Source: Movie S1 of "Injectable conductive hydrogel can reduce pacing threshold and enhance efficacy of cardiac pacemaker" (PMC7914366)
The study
The authors make an injectable conductive hydrogel (PAMB-gelatin) and test, in rat hearts, how material placed at the electrode-tissue contact affects electrical pacing. Comparison groups are electrode alone and plain gelatin.

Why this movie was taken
It appears to be the electrode-only group, with no material injected. An explanted Sprague Dawley rat heart, perfused through the aorta (Langendorff) and beating on its own, was loaded with the voltage-sensitive dye di-4 ANEPPS; contraction was blocked with 2,3-butanedione monoxime to prevent motion noise. The cathode was inserted near the apex and stimulated at 0.5 V, 6 Hz, 4 ms pulses. Pseudocolour is computed from the optical signal. The first frame has pixel axes (to about 128) and no colour bar; the last has a colour bar from about -3 to 3. The bar has no stated unit; it may be phase, but this is unsure. The labels 'APEX' and 'Electrode' and the black arrows are overlays. Frame interval and spatial scale are not given.

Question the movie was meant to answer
How does electrical activity spread over the heart during this stimulation, and what happens around the electrode?

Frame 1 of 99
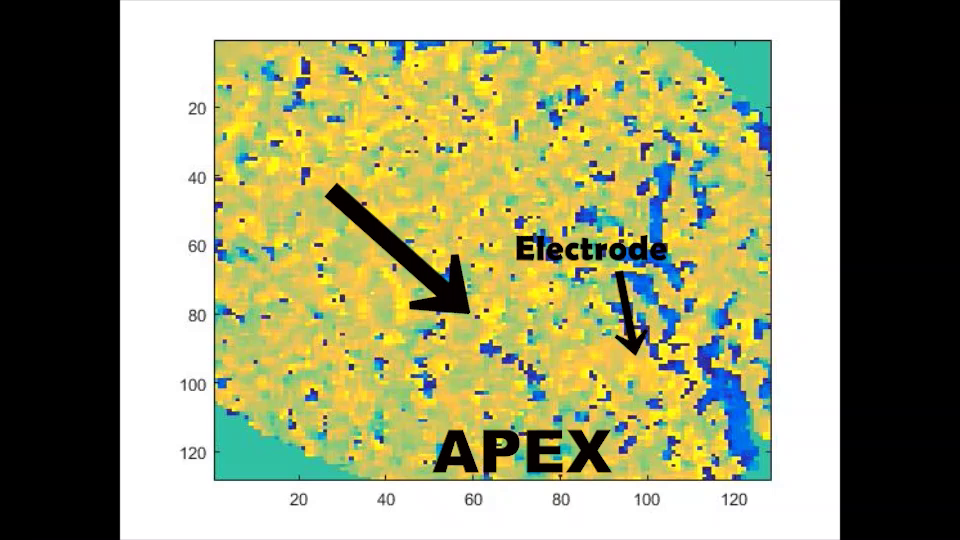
The ventricular wall of this rat heart is a sheet of cardiomyocytes joined end to end by connexin-43 gap junctions. When one cell fires, sodium channels drive its upstroke, and current through the junctions brings its neighbours to threshold. In a spontaneous beat, the sinus node starts the impulse and the His-Purkinje network delivers it to the ventricles. Di-4 ANEPPS in the membranes reports this voltage, while BDM keeps the muscle from contracting.

The cathode near the apex tests a second way in: it must depolarize enough adjoining myocytes together to overcome the current drained by their resting neighbours. At 0.5 V, poor contact could leave that patch below threshold, so the question is whether waves leave the electrode or arrive from elsewhere. The large overlaid arrow probably marks the authors' reading of propagation toward the apical region.

At this moment the ventricle shows no organized wavefront. Most of the surface shares a similar, grainy value, as expected between activations, though one frame cannot fix the stage of the cycle. Irregular streaks near the electrode and along the adjacent flank differ from the rest; they may be out-of-step muscle, vessels or weak dye signal. If the map is phase, scattered opposite-extreme pixels could simply be noise wrapping around the cycle boundary.

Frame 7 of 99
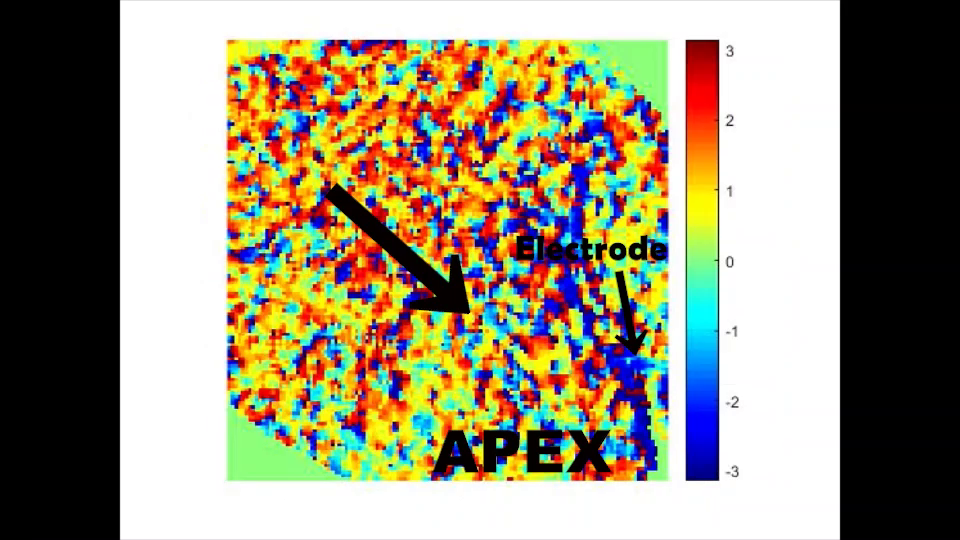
The ventricle still carries no organized activation, and its myocytes are losing the value they shared at the start. The upper and middle wall slips from about 1.8 to 1.5 and the apical flank away from the cathode from about 1.6 to 1.1, while mid and low values break in as scattered patches, most densely on the electrode side. No continuous edge advances from the cathode or from the base, so there is no sign yet that a pulse has captured. This would fit resting muscle between beats: with little voltage change, dye noise dominates, and if the map is phase (the bar's limits are close to ±π), that noise would scatter across the cycle.

The abrupt rise in contrast at the end comes with a new colour scale and a rescaled heart; the values themselves continue across it, so it cannot be read as sudden depolarization or fibrillation. The electrode arrow did not move with the tissue, leaving the exact contact site uncertain.

The low-value strip running apically from the electrode stays in place but sinks from about −2.4 to −2.9. It is therefore not a travelling wave, yet it is not quite inert either; a coronary vessel, weakly stained muscle or muscle at its own stage could produce it.

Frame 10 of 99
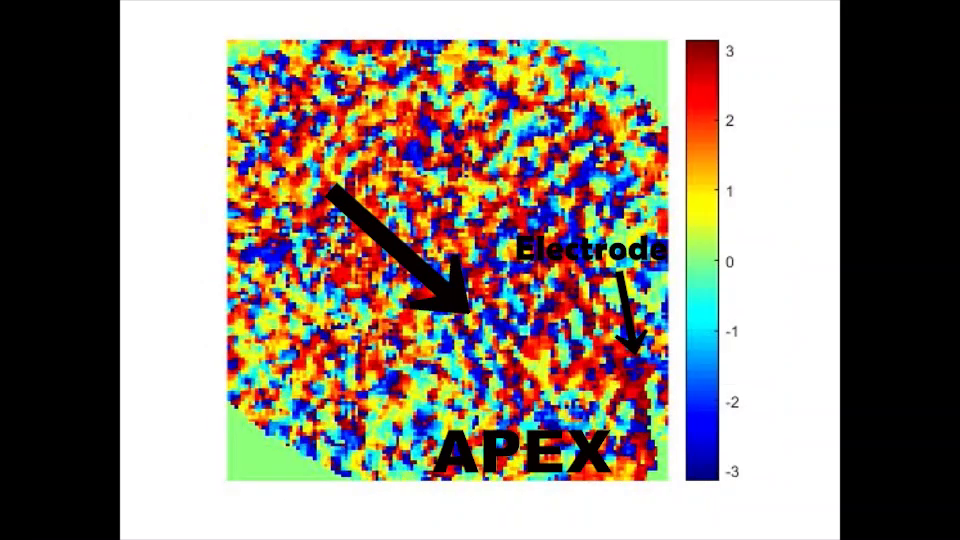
The strip of tissue running from the electrode toward the apex is the one place changing as a unit, while the rest of the ventricle still shows no wavefront. Its values sink toward the low extreme, then reappear at the high extreme with almost no passage through the middle, and the contact site itself follows slightly later. A voltage cannot plausibly jump like that, so this supports reading the map as phase: the strip probably crossed the ±π boundary, a small step in its cycle rather than a sudden depolarization.

The strip therefore carries a shared signal. Myocytes coupled through gap junctions could produce it, but so could a stimulus artefact or residual motion at the heart's edge. The change does not spread outward, so capture remains unproven. Elsewhere about two-thirds of the surface also steps downward from frame to frame, but neighbouring patches are at such different stages that no border forms, as expected where noise outweighs voltage change.

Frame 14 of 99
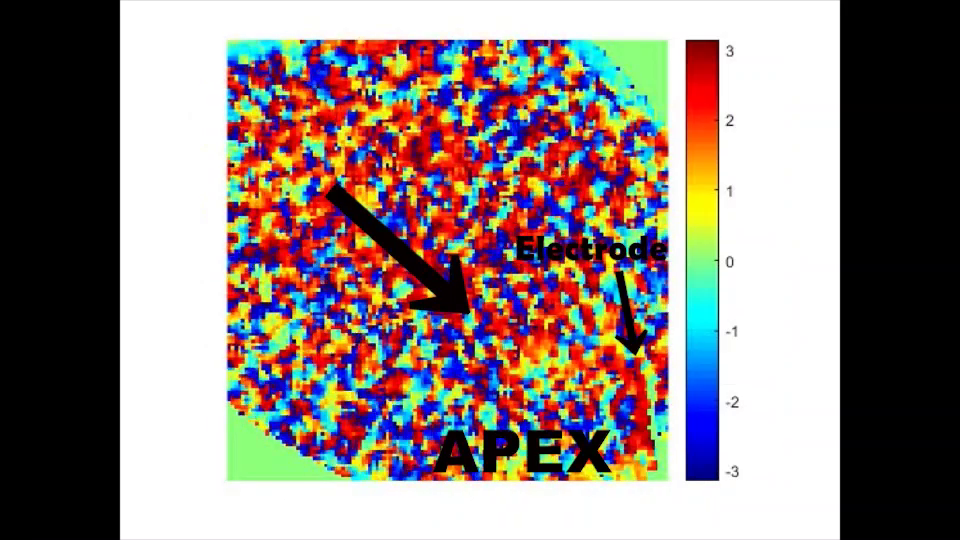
The ventricle may be starting to share a common phase, but it still shows no wavefront. Across the upper and middle wall, mid-range patches thin out while the high and low extremes gain ground, gradually and in many places at once. If the map is phase, the two extremes are neighbouring points of one cycle, so this could be a weak, shared step across the ±π boundary. A slow signal common to coupled myocytes, or the filtering used to compute the map, could produce it.

Near the cathode, the last low pixels at the contact turn high, joining the strip, which otherwise holds its value. Muscle on its apical side settles into a loose patch of moderately high values. This local agreement does not expand into a travelling front, so it could be subthreshold polarization, a stimulus artefact or residual motion, and does not establish capture.

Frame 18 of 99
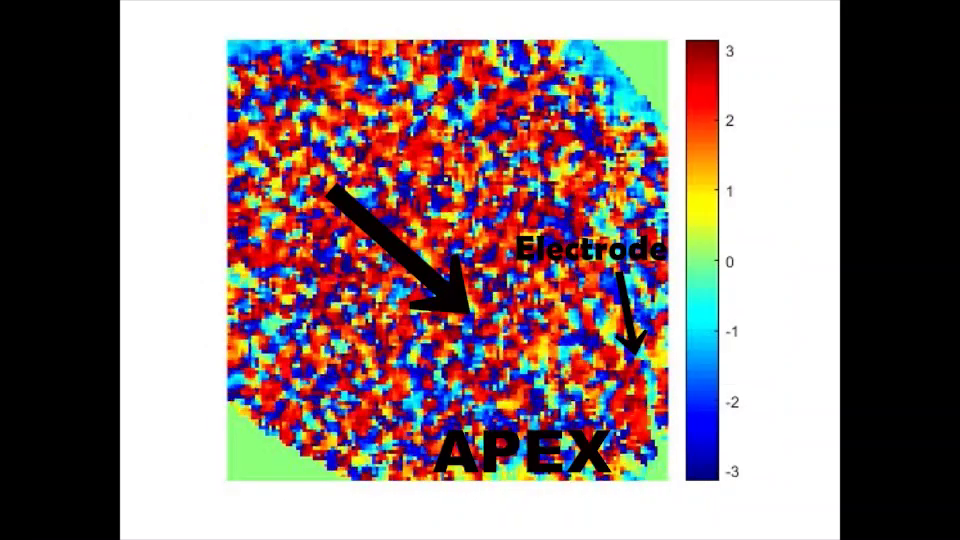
The ventricle continues its weak, shared drift, and the muscle that lagged is now joining. On the flank away from the cathode and toward the apex, mid-range patches shrink and the two extremes replace them, as the upper and middle wall did earlier. If this is phase, that lag fits a slow upper-to-apical progression, the sense of the authors' arrow. The change is still piecemeal and has no continuous edge, so a conducted wave through coupled myocytes remains a guess; uneven dye signal or filtering could also stagger it.

At the cathode, the strip loses its uniformity: mid and low values break into it, and its apical tip flips from high to low. Its neighbours do not follow, so no captured beat is leaving the electrode.

Along the heart's margin on the basal side of the electrode, a smooth band near −1 widens. That agreement between neighbouring pixels could be the start of an organized signal, but light scattered past the tissue edge, or residual motion, could also produce it.

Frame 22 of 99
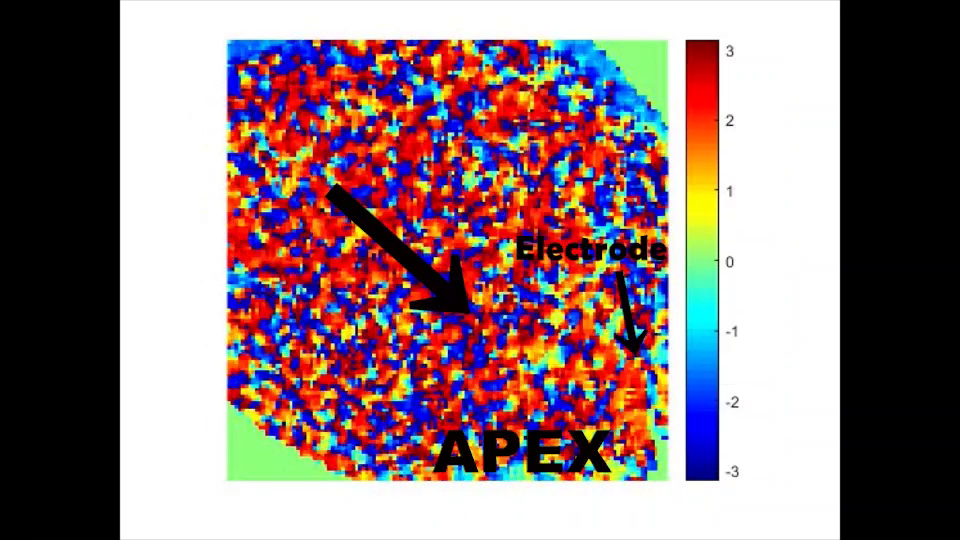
The muscle strip by the cathode is still advancing through its cycle, while the ventricle as a whole has no wavefront. Read as phase, the strip earlier fell through −π and reappeared near +π; it now slides steadily from about 2.6 to about 2. Most of it moves together, although mid and low values remain scattered within it.

The smooth basal margins move the same way, from about −1 toward −1.5, and pale patches on the apical flank sink to low values. A common downward direction suggests a shared slow rhythm, with the strip probably well ahead of the margins. Coupled myocytes firing in sequence could produce that offset, but so could residual motion or scattered light, since both regions lie at the heart's edge.

The moderately high patch beside the strip persists without enlarging into a front. Nothing spreads from the contact, so capture remains unproven; weak current delivery at the bare electrode is one possible reason.

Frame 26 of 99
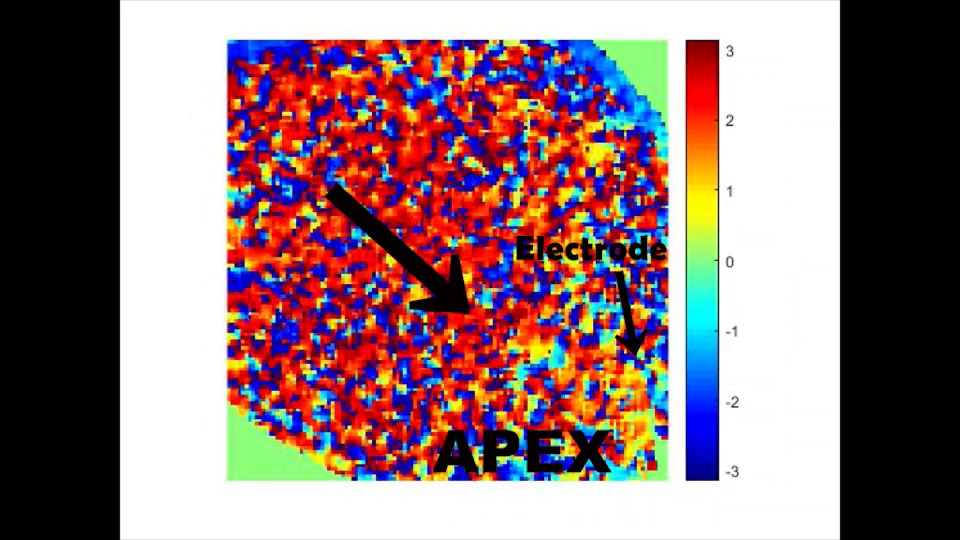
The ventricle is taking another shared step through its cycle, now clearest in the upper and middle wall. High values near 2 to 3 gain ground there while many low patches shrink, with no moving edge. Read as phase, this is the same downward drift continuing across the ±π boundary, which supports a slow signal common to much of the wall, or filtering that imposes one, over pure noise.

The strip by the cathode slides on from about 2 toward 1 to 1.5, and the patch beside it falls to about 1, with some pixels near 0. More mid-range values also appear basal to the electrode. Electrode-side muscle may therefore lead the main wall, which weakens my earlier guess of upper-to-apical progression.

The basal margin deepens toward −2, roughly half a cycle from the strip, so "well ahead" was too firm: lead and lag are indistinguishable there, and opposite edge signals could come from residual motion. Capture remains unproven.

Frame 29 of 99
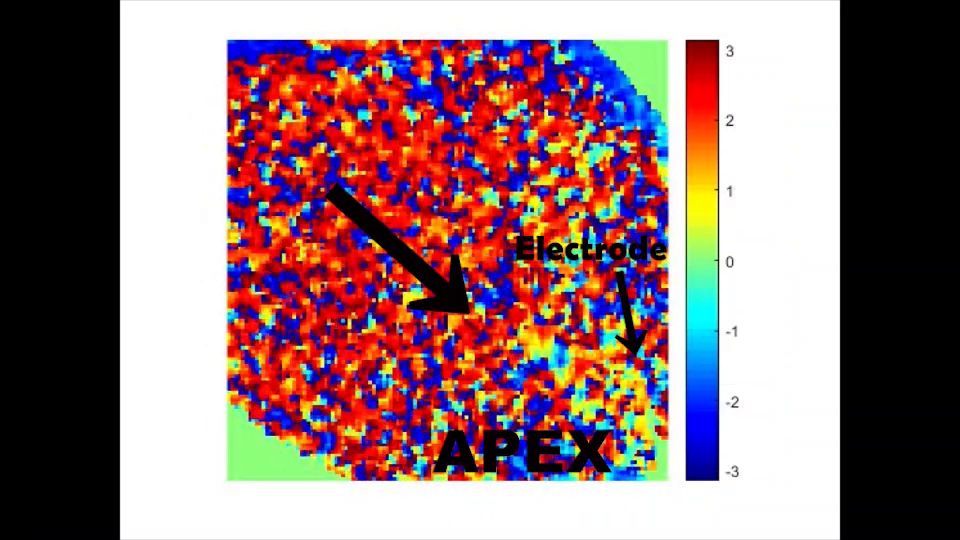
The muscle strip by the cathode keeps running ahead of the rest of the ventricle, though still without a wavefront. Read as phase, values have been falling with time: the strip slips from about 1.4 to 1, with some pixels at or below 0. The upper and middle wall barely moves, from about 2.7 to 2.6, but more of it agrees as low patches thin out. The apical flank opposite does the same at almost the same values, so it now keeps step with the main wall. The flank basal to the electrode stays a disordered mixture and gains no clear lead.

The lead is thus mainly that of the strip and its ragged surroundings, and nothing here shows that the cathode caused it. In mouse hearts, Purkinje-delivered beats usually reach the left ventricular surface first near the apex (PMC7957598), so a spontaneous beat could give early activity here, as could filtering of a weak signal. A conducted wave should make a coherent moving edge, and none appears. The basal margin deepens only slightly.

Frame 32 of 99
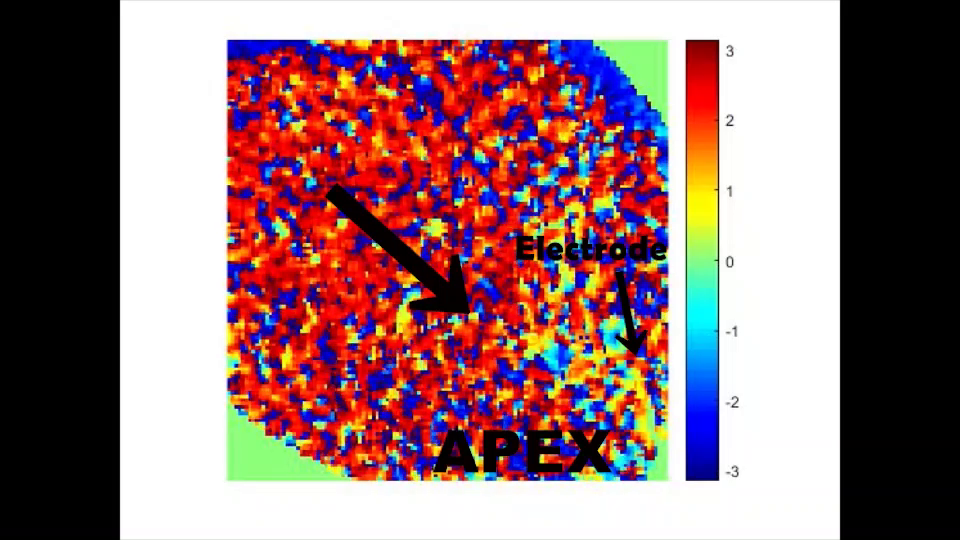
The muscle strip at the cathode is still furthest along in its cycle, while the rest of the ventricle holds nearly still. Read as phase, the patch on the apical side of the contact and muscle right next to it now include clusters near −1, and the strip mixes values around 1 with some at or below 0. Around them, pixels are spread over almost the whole cycle, and the flank basal to the contact gains no mid-range values. Most of the wall stays near 2.6, and the opposite apical flank shares that value, so these regions form one slow group.

This keeps the electrode-side lead but confines it to the strip and small clusters, without the continuous edge expected of a wave passing through gap junctions. Wide scatter is also what a weak dye signal would give. Passing zero need not mean depolarization, because the map's phase convention is not given. The basal margin deepens beyond −2, still out of step with its neighbours, so residual motion or scattered light there remains possible. Capture is still unproven.

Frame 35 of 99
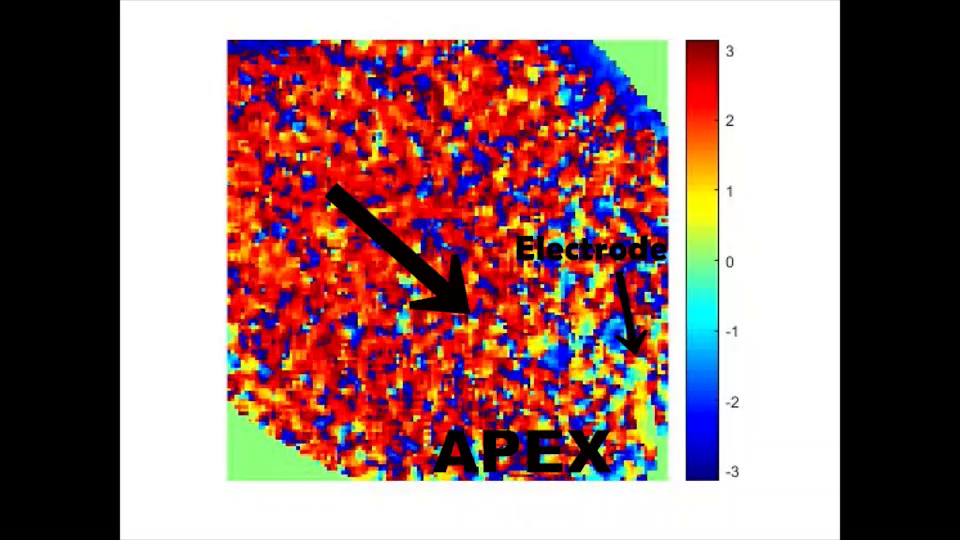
The muscle by the cathode moves further through its cycle, but the leading area does not grow outward. Read as phase, the two compact clusters near the contact that stood around −1 sink toward −1.5 to −2, and the strip eases from about 1 toward 0.5. On the side facing the main wall, mid-range values thin out and high and low pixels intermix. A captured beat should instead recruit neighbouring myocytes through their gap junctions in a continuous, widening front. This favours a local signal, perhaps subthreshold polarization, a stimulus artefact or residual motion, though weak dye signal could hide a faint wave.

Most of the ventricle stays near 2.5, and agreement within it keeps rising, including on the opposite apical flank. Only along that flank's outer margin do values near 1 become more common, which may be an edge effect. The basal margin barely changes.

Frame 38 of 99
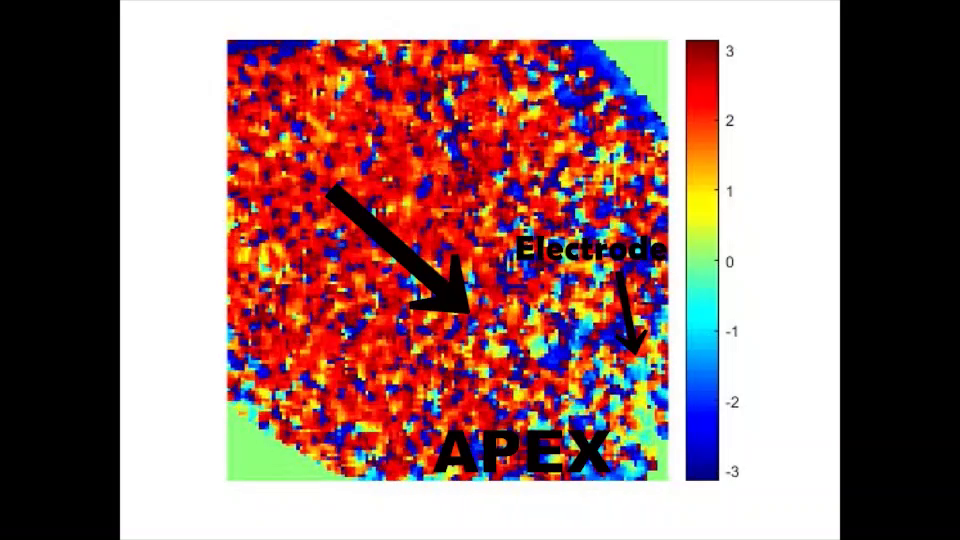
The muscle strip by the cathode steps further through its cycle on its own, while its neighbours do not follow. Read as phase, the strip slides from about 0.5 to around 0, with many values below. It has now fallen from about 2 to 0 while most of the wall has stayed near 2.5. Around the contact and basal to it, pixels remain spread over the whole cycle in much the same proportions, and the central wall gains few mid-range values. A captured beat would recruit this muscle through its gap junctions in a continuous edge, so none is visible. Weak dye signal could still break one up, so capture is neither shown nor excluded.

The apical wall away from the cathode loses some low pixels and stays level with the main wall near 2.5. Its outer margin instead drops from about 1 toward 0 to −1, a second early region. Activation from more than one site could do this, but edge motion or scattered light is equally possible.

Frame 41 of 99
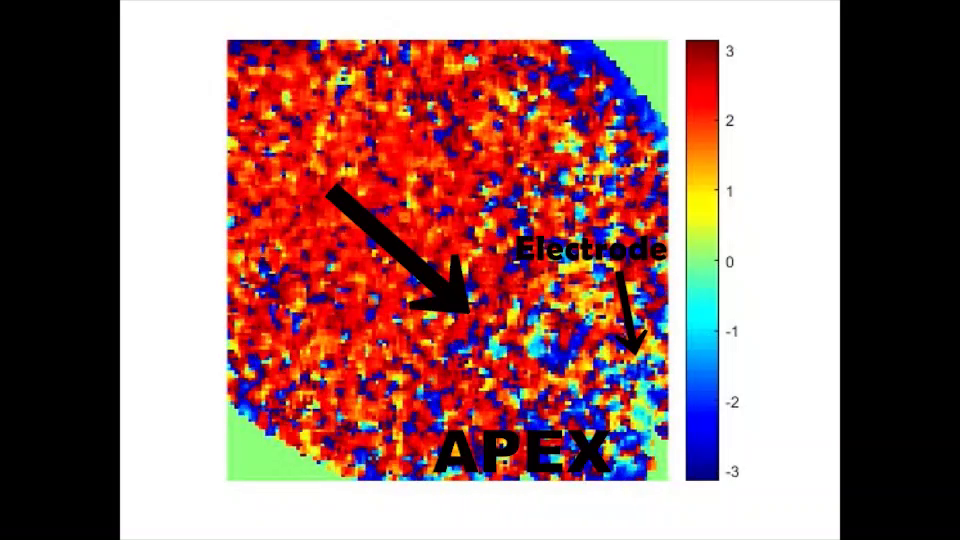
Most of the ventricle now shares a stage of its cycle more closely, while muscle beside the cathode pulls further ahead. Across the upper and middle wall, isolated low pixels thin out in place and values near 2 to 2.5 merge into larger areas. Voltage shared through gap junctions could produce this agreement, as could a filter imposing one rhythm on noise.

The strip by the cathode falls from around 0 toward −1, with pixels near −2 at the contact, so its phase gap from the slowly moving wall widens. A fixed conduction delay at one steady rate would hold that gap constant. Electrode-side muscle may be entering a faster part of its cycle, but a local stimulus artefact or motion remains possible.

The outer margin of the opposite apical flank also drops, to about −2, while muscle inside it stays with the wall. That confinement favours an edge effect over a second activation site. No continuous front leaves the cathode, so capture remains unproven.

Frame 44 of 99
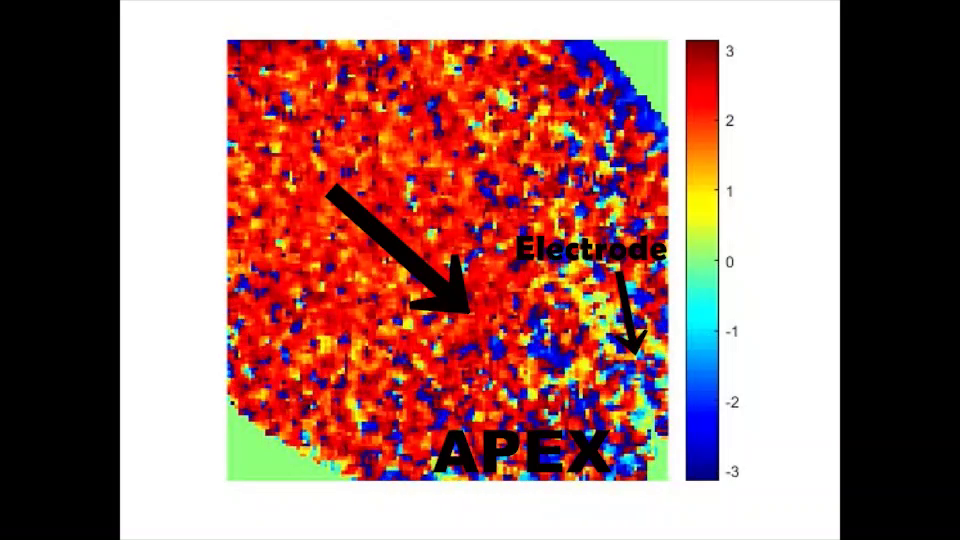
The ventricle is consolidating around one stage of its cycle, and the out-of-step muscle is confined more closely to the cathode. In the central wall between the large arrow and the contact, scattered low pixels give way to values near 2 to 2.5, so no wave is advancing there. A captured beat should keep recruiting coupled myocytes outward; here the border draws back, although low pixels crossing −π would also reappear as high values, so some may simply be further along.

Beside the contact, a patch on the basal side eases from about 1 to 1.5 toward 0.5 to 1, while the neighbouring cluster near −1 deepens toward −2. Adjacent muscle is thus moving the same way, at different stages, probably through a weak local response, a stimulus artefact or residual motion. The strip stays mixed around 0 to −2, and the basal margin hardly changes. Capture remains unproven.

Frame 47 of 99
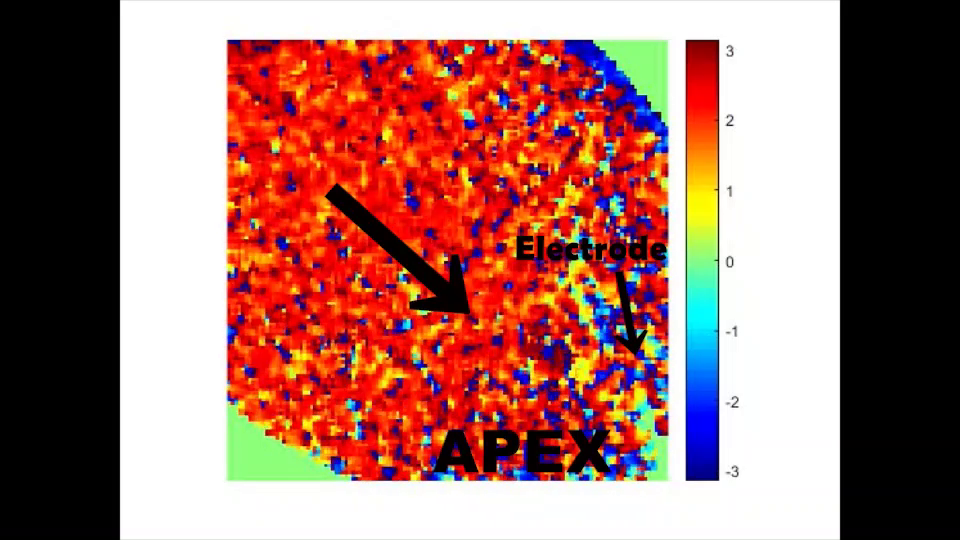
The muscle beside the cathode is passing through its cycle in sequence, but this still does not recruit the ventricle. The low cluster on the wall side of the contact sinks from about −2 toward −3, then much of it reappears near +3. This strengthens the phase reading. It also corrects my last note: some of the apparent drawing back near the contact was probably muscle wrapping past −π.

The neighbouring patch, basal and closer to the cathode, follows from about 0 to 1 down to −1 and −2, while a small spot on its apical side stays near 1. That order could reflect local spread between coupled myocytes, though weak polarization, residual motion or a stimulus artefact could also be staggered.

Most of the wall stays near 2 to 2.5, so electrode-side muscle is cycling out of step with it, as failed capture would allow. The basal margin also nears −3, with a few pixels turning high, so the edge has a comparable drift.

